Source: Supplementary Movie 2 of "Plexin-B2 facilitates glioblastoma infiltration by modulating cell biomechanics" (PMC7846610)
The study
The authors use patient-derived human glioblastoma stem cell (GSC) lines, remove Plexin-B2 with CRISPR/Cas9 or overexpress it from a lentiviral cDNA, and test in mouse brain transplants and in culture what this does to invasion, adhesion, responses to the substrate and movement.

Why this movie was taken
It is part of the live imaging of cell locomotion, here for the line SD3. Three panels side by side, labelled in the frames: left, control (SD3 Ctrl); middle, Plexin-B2 knockout (SD3 PB2-KO); right, Plexin-B2 overexpression (SD3 PB2-OE). Cells are on a laminin-coated glass-bottom dish. Blue is Hoechst, which labels nuclei; cell outlines are not shown. Thin coloured lines are the tracks of selected nuclei, not of all nuclei. Images were taken every 3 min for 90 min; the printed clock (hh:mm) runs from 00:00 to 01:30. The file has more video frames than distinct images, so many repeat. Scale bars 50 µm.

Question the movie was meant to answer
Does changing the level of Plexin-B2, down or up, alter how far and how fast SD3 cells move, compared with control cells?

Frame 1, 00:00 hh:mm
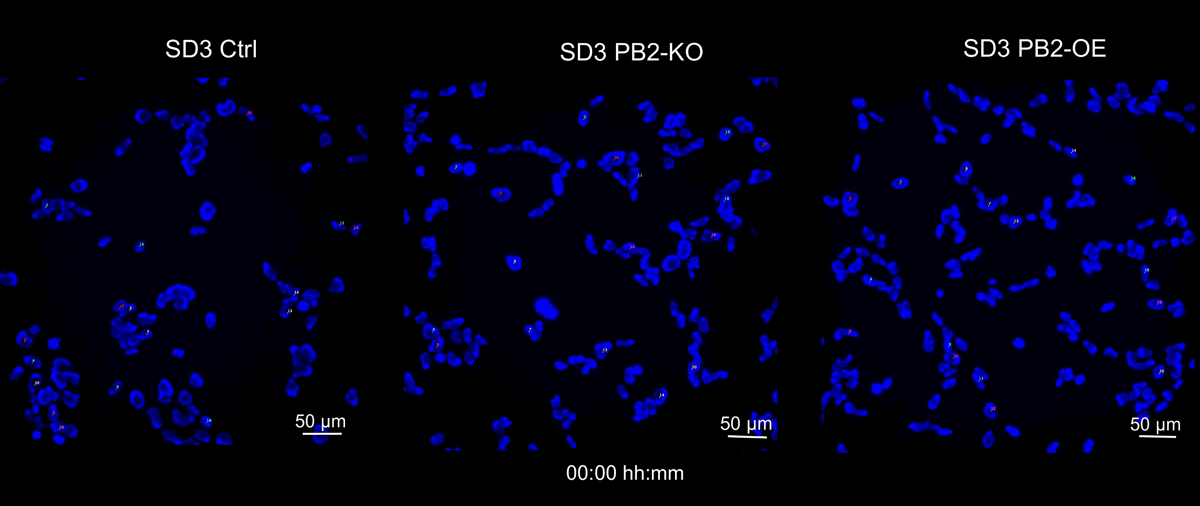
These glioblastoma stem cells are crawling cells on a laminin coat. Integrins, typically α6β1, grip the laminin, actin pushes a protrusion forward, and actomyosin contraction pulls the cell body and nucleus after it. Plexin-B2, a semaphorin receptor, can tune this cycle: in human embryonic stem cells its overexpression lowers and its loss raises the activity of Rap GTPases (PMC8517024), which support integrin adhesion, while B-family plexins also bind RhoGEFs that activate RhoA (PMC4138210). Because locomotion needs adhesion that forms and releases in balance, either losing or overexpressing the receptor could plausibly change speed.

Hoechst reports only the nuclei, so each one stands in for its cell body; protrusions and membrane contacts stay unseen. At time zero the cells in all three conditions are attached in small groups, files and as scattered singles. Control cells sit mostly in compact clumps with open laminin between them, whereas knockout and overexpressing cells more often form files. Nuclei in these files are often elongated along the file, probably because the cells are stretched or polarised that way, but nuclei overall are about equally elongated in the three conditions. Seeding density and local placement could also explain the different grouping, and the numbered cells have no tracks yet, so nothing here speaks to motility.

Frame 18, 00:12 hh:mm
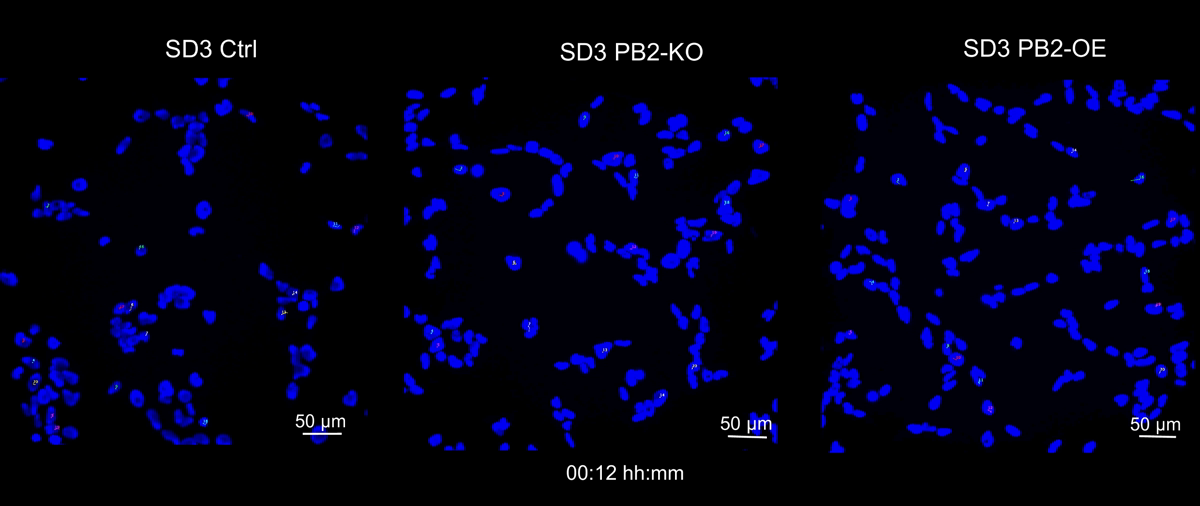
Most cells in all three conditions are only starting to move: over 12 minutes most nuclei stay within about one nuclear length of where they began, and the clumps and files keep their shape. That fits cells whose laminin adhesions, and probably neighbour contacts, release slowly compared with this interval. The exception is an isolated overexpressing cell near the outer edge, whose nucleus travels about 14 µm, sideways at a steady 4 µm or so per 3 minutes and then, after 00:09, turning. A few control and knockout cells take smaller steps, mostly under 10 µm. With only selected cells tracked, the conditions cannot yet be ranked.

The largest jumps are probably not crawling. In the knockout, a bright, blurred nuclear body shifts roughly 80 µm within the first 3 minutes, then stops beside the end of a file. Among the overexpressing cells, a small round nucleus jumps nearly 90 µm, drifts to the edge of the field by 00:06 and is gone by 00:09. Both are untracked and were probably loose cells drifting in the medium. Nuclei brighten in all three conditions and look more uniformly filled, most likely because Hoechst is still being taken up rather than because chromatin changes.

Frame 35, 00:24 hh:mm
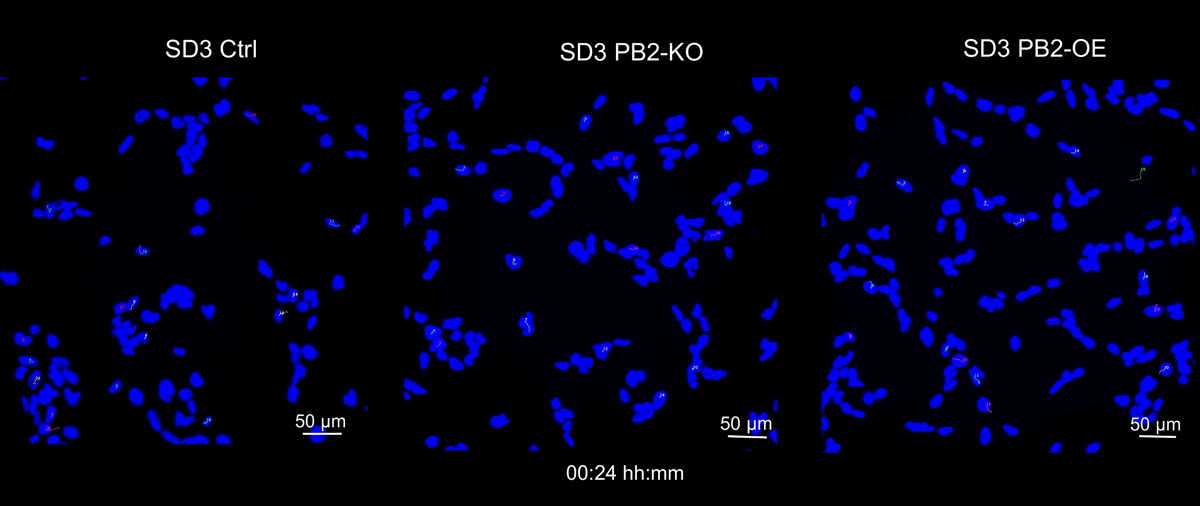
Most cells in all three conditions are still held near their starting places, with clumps and files intact, but a few are now covering ground. The clearest is the isolated overexpressing cell near the outer edge: having turned sharply off its sideways path, it travelled about 27 µm over these 12 minutes, a little over 2 µm/min, half of that in one 3-minute step ending at 00:21. A turn like this suggests that a new protrusion took over as the leading edge while the old front lost its grip, and the long step that tension released the rear at once, though neither is seen.

Freedom from neighbours may help but is not enough: isolated tracked cells in the control and knockout have drawn only short, curved paths, about a nuclear length or less. Nor is movement special to overexpression, since a control cell in a loose cluster has shifted about 10 µm sideways among its neighbours. Yet the leader is not quite alone: among all nuclei that can be followed, overexpressing ones shift by a median of nearly 4 µm, against about 2 µm in control and knockout. With one field each and different crowding, that is a hint, not an effect of Plexin-B2.

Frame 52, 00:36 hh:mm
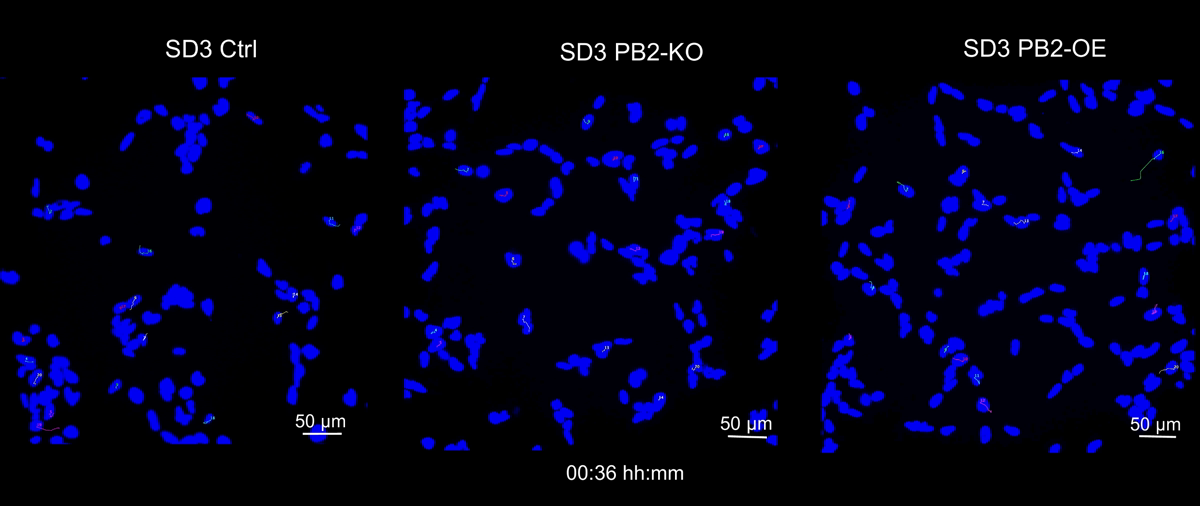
A control cell at the edge of the lower crowded group has now started to crawl, its nucleus advancing about 16 µm along one heading in these 12 minutes. It matches the isolated overexpressing cell, whose nucleus gains about 17 µm, roughly 1.4 µm/min, more than half of it in one step just after a near-pause around 00:30. The overexpressing cell also veers by some 40° from the course it took after its turn, so its front is still being steered. Its track lengthens much more because the line first catches up with a nucleus already ahead of it. Such pausing would fit a cycle of gripping laminin, building tension and releasing the rear, but 3-minute sampling of nuclei cannot show those steps.

Elsewhere clumps and files hold, and cells mostly shuffle. Some overexpressing cells beside neighbours lengthen their paths, so contact slows cells without fully immobilising them; one of them, near a crowded group at the edge, advances about 8 µm toward its neighbours. Tracked knockout cells mostly make short, curved steps. That hints at less net movement, but chosen tracks do not establish it.

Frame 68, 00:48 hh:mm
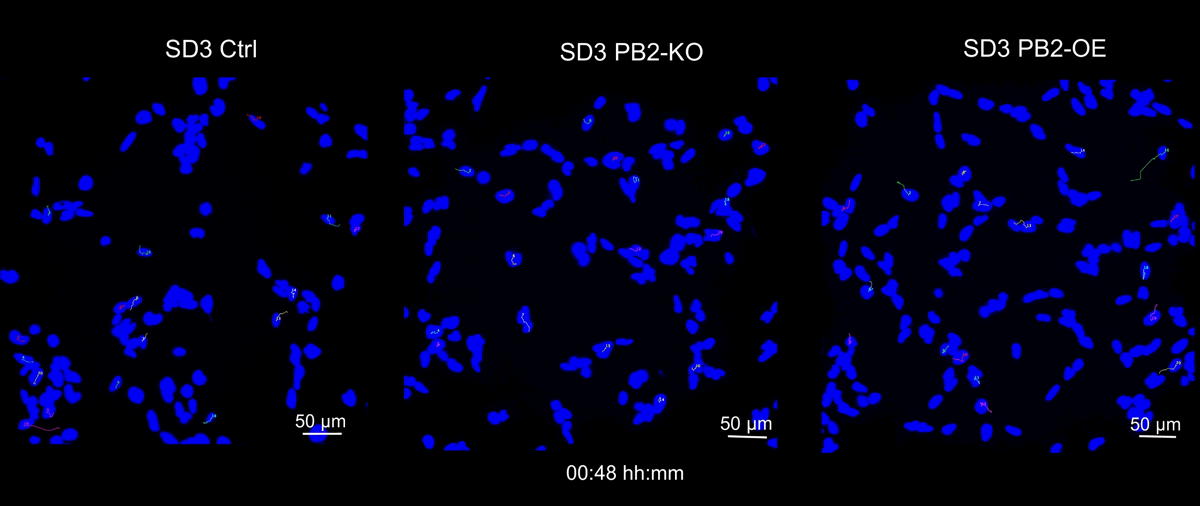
The balance between individual cells shifts, because the leading overexpressing cell is now slowing while a control cell keeps crawling. The isolated overexpressing cell holds its heading but advances only about 6 µm in these 12 minutes, roughly 0.5 µm/min, against more than 2 µm/min just after its turn. Its front may have stalled, or its rear may be slow to let go of laminin; nuclei alone cannot tell these apart. Meanwhile the control cell leaving the lower crowded group continues in one direction, about 15 µm over the same time, so the normal receptor level also allows persistent movement, even beside neighbours.

Most other tracked cells shuffle within about a nuclear length. Some overexpressing cells loop back over their own path, adding track length without displacement, as expected if protrusions compete without one winning. Distance travelled and net displacement must therefore be judged separately. Across all nuclei that can be followed, the median shift is still nearly 4 µm in the overexpressing field and about 2 µm in the other two. Overexpressing cells thus move more in this field, while no deficit shows without Plexin-B2; crowding rather than genotype could contribute.

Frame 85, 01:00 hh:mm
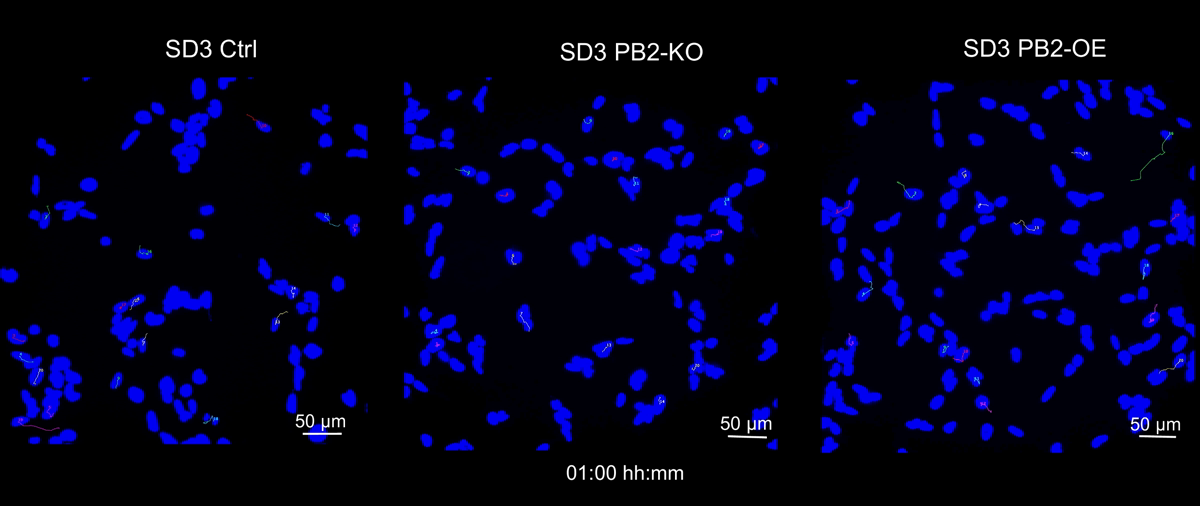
The isolated overexpressing cell has restarted: it bends off its old heading and covers about 25 µm in 12 minutes, back to roughly 2 µm/min, in even steps of 5-8 µm from the first 3 minutes on. The slowdown was therefore a pause before re-steering, not lasting loss of motility. A competing protrusion probably became the new front, with contraction and rear release bringing the nucleus after it, though neither is visible.

Controls also move: a small, elongated nucleus beside the upper clump advances about 10 µm along a nearly straight path, and the tracked cell leaving the lower crowded group continues outward, more slowly than before, by roughly 6-9 µm. Normal Plexin-B2 levels thus support persistent crawling too.

The tracked knockout cells, including the isolated ones, mostly wobble within a nuclear length, so lack of neighbours alone does not set them moving. Overexpressing cells other than the leader are slower than it but not static: two tracked ones keep a heading and lengthen their paths by about 6-11 µm. The contrast hints at weaker displacement without Plexin-B2, but rests on a few selected cells.

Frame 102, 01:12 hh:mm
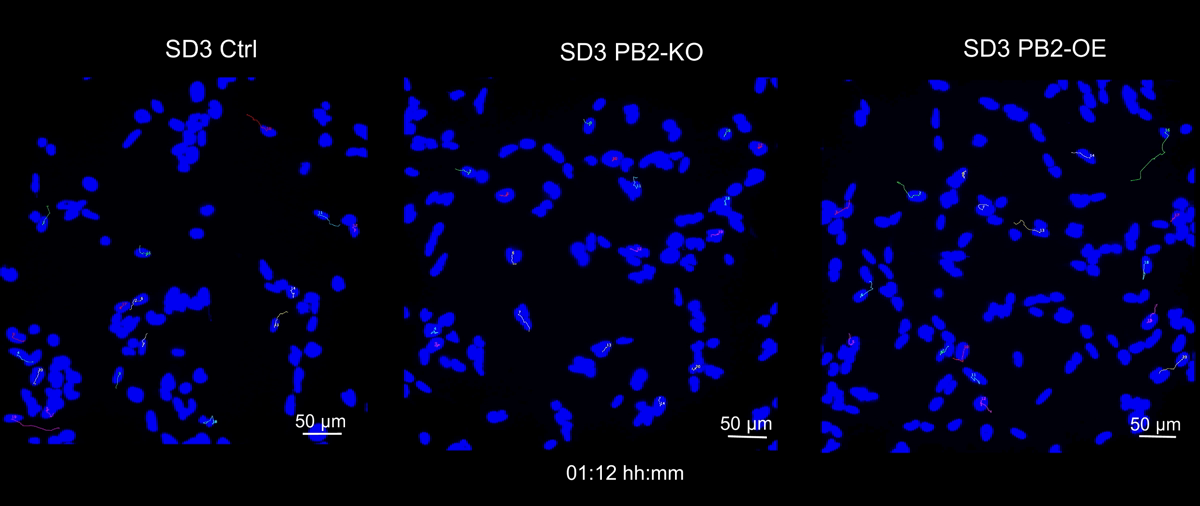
The leading overexpressing cell has stopped again: after its restart, its nucleus shifts by only about 4 µm from 01:00 to 01:12. Its motility thus comes in bursts, and a high Plexin-B2 level does not keep it crawling. Its front may have lost traction or its rear may be held on laminin. Contact between unseen protrusions is another possible cause, since two untracked cells are nearby: one slides about 8 µm alongside without coming closer, its nucleus staying about 29 µm away, and one at the end of a file draws a few micrometres nearer.

Controls supply several of the clearest steps. The elongated nucleus beside the upper clump and the cell leaving the lower crowded group each advance roughly 6-10 µm on their existing headings, so their polarity holds. Another tracked control cell edges away from its small group by a similar distance. One relatively isolated overexpressing cell also creeps forward, by about 5 µm.

Tracked knockout cells still mostly wobble in place. The long overexpressing track is one cell's bursts, yet it is not the only sign of motility there: nuclei that can be followed again shift by a median of nearly 4 µm, about twice the control and knockout values.

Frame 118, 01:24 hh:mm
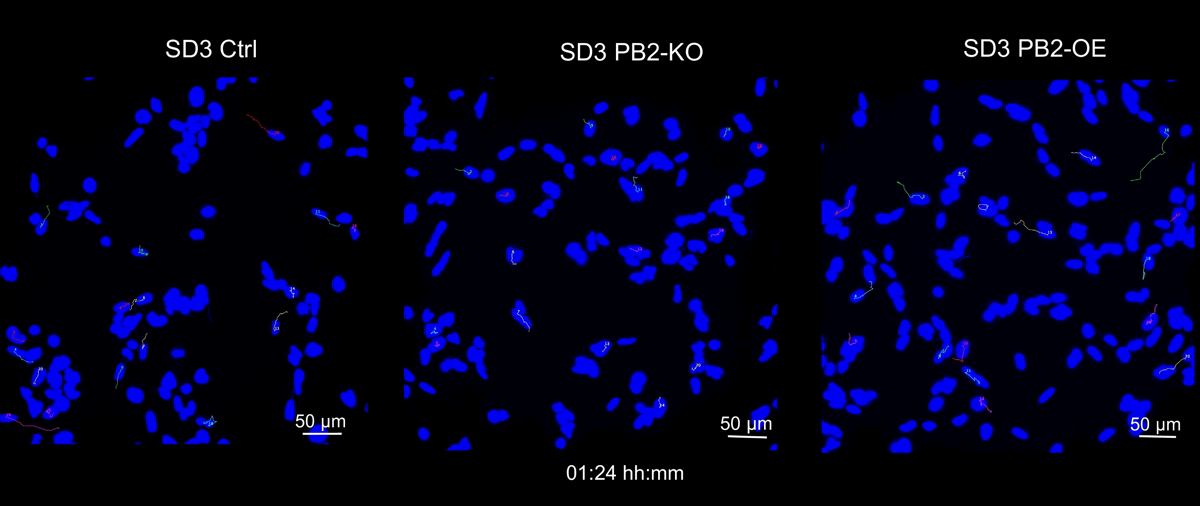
The most persistent control crawlers still hold their polarity: the elongated nucleus beside the upper clump advances about 11 µm further on its heading, and the cell that left the lower crowded group adds about 6 µm and reaches the edge of the field. Their fronts are evidently still winning traction while their rears let go. The control cell that had edged away from its group has nearly stopped, moving only about 3 µm.

The overexpressing leader stays parked, its nucleus barely shifting since just after 01:00. Its nearest neighbour's nucleus keeps its distance, so contact remains only a guess, and stalled adhesion release would explain the stop equally well. Meanwhile another overexpressing cell, next to another nucleus, gains roughly 10 µm, about half of it in the last 3 minutes, so stop-and-go crawling is not unique to the leader.

Tracked knockout cells still wobble within a nuclear length, but an untracked, elongated knockout nucleus leaves a crowded group and travels about 17 µm, roughly 1.4 µm/min. Cells lacking Plexin-B2 can therefore still polarise, release and crawl, and the selected tracks under-represent that.

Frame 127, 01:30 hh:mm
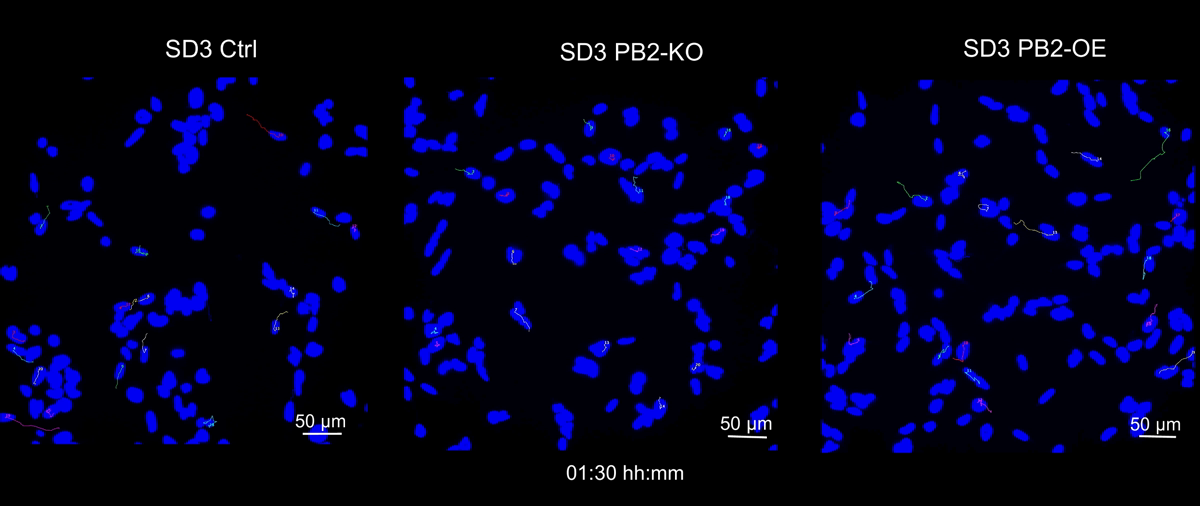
The cells end the recording mostly anchored, with only small steps in these last 6 minutes. The overexpressing leader stays parked. Two other overexpressing cells creep about 5 µm along their headings, so their polarity persists, while the elongated control nucleus adds only a few micrometres.

In the crowded overexpressing group near the edge, small Hoechst-positive bodies appear beside a nucleus by 01:27 and remain. They could be nuclear fragmentation in a dying cell, or overlapping material coming apart; two timepoints cannot decide.

Measured end to end, the leader's track spans roughly 80 µm and a control track from the lower crowded group almost 70 µm. The longest knockout track reaches only about 33 µm, although an untracked knockout nucleus has moved about 50 µm since the start. The median tracked span is about 12 µm without Plexin-B2, 20 µm in controls and 26 µm with excess. These selected tracks fit reduced net displacement without the receptor, possibly through altered adhesion turnover or contractility. Following single nuclei without selection, though, puts the knockout no lower than control and the overexpressing cells clearly ahead of both. Choice of cells, crowding and having one field each can explain such disagreement, so neither effect is established.

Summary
Glioblastoma stem cells crawl on laminin by gripping it through integrins, protruding with actin, pulling the nucleus forward by actomyosin contraction and releasing the rear. Plexin-B2 can tune this cycle through Rap and RhoA signalling (known from other work, PMC8517024, PMC4138210). Hoechst shows only the nuclei, so the movie records the net result.

At 00:00 the cells were attached as clumps, files and singles, and until 00:12 most stayed within a nuclear length. By 00:24 an isolated overexpressing cell had turned and crawled at over 2 µm/min. It slowed by 00:48, restarted by 01:00 and was parked from just after that. A control cell left its crowded group, mainly between 00:24 and 00:48, and another crawled away beside the upper clump, mainly after 00:48. Tracked knockout cells mostly wobbled locally, but an untracked one crawled about 50 µm over the recording. Most cells made little headway, while several files slowly opened gaps. Adhesion turnover and contractility remain inferred.

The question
The movie answers this only partly, and two ways of reading it disagree. In the selected tracks at 01:30, knockout cells gained least: median end-to-end span about 12 µm, against 20 µm in controls and 26 µm with overexpression (17 tracks each). The longest were about 33, 68 and 80 µm. This suggests less net displacement without Plexin-B2. The frames at 00:48, 01:12 and 01:30 show it best.

All separate nuclei that can be followed after 00:12, chosen without regard to tracks, give another order: a typical shift per 12 minutes of about 1.4 µm in control, 2.1 µm in knockout and 3.8 µm in overexpressing cells. So in this field excess receptor goes with more movement, and the knockout deficit depends on which cells are chosen. Nuclei inside clumps, commonest in controls, escape this count although one of the fastest controls came from one. Typical 3-minute steps are about 1 µm, near the resolution, so speed is less certain than displacement. There is one field per condition, with differing crowding. A causal effect needs all nuclei, replicates and re-expression of Plexin-B2 in knockouts.

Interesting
1. Crawling comes in bursts. The overexpressing leader paused, re-steered and stopped, while tracked knockout cells moved with little net gain. Plexin-B2 might affect how long a front persists more than peak speed. The bursts are clear in the leader; the role of Plexin-B2 is a guess, and the untracked knockout crawler speaks against a strict requirement. Faster imaging of F-actin and paxillin, with persistence measured in all cells, would test it.

2. Nuclei brighten until the signal reaches its ceiling, by about 00:20 in knockout and overexpressing cells but only around 00:40 in controls. Hoechst is probably still entering, and controls may load more slowly or export more dye. Confidence is high for the brightening, low for a genotype difference, because staining or display may differ. The nuclei also look broader, but saturation alone could do that, so flattening by cell spreading is unproven. A stable histone label with z-stacks, and Hoechst loading with an efflux blocker, would tell.

3. Some files open gaps between nuclei by 01:30, as in a knockout arc and an overexpressing row, while other neighbours in them stay joined. Typical nearest-neighbour spacing rises slightly in all three conditions, so no genotype difference shows. Cell-cell adhesion may be weakening, or cells may simply be spreading apart. Confidence is moderate for those files, low for the population, because brighter nuclei merge when counted. Density-matched seeding with cadherin imaging would test it.

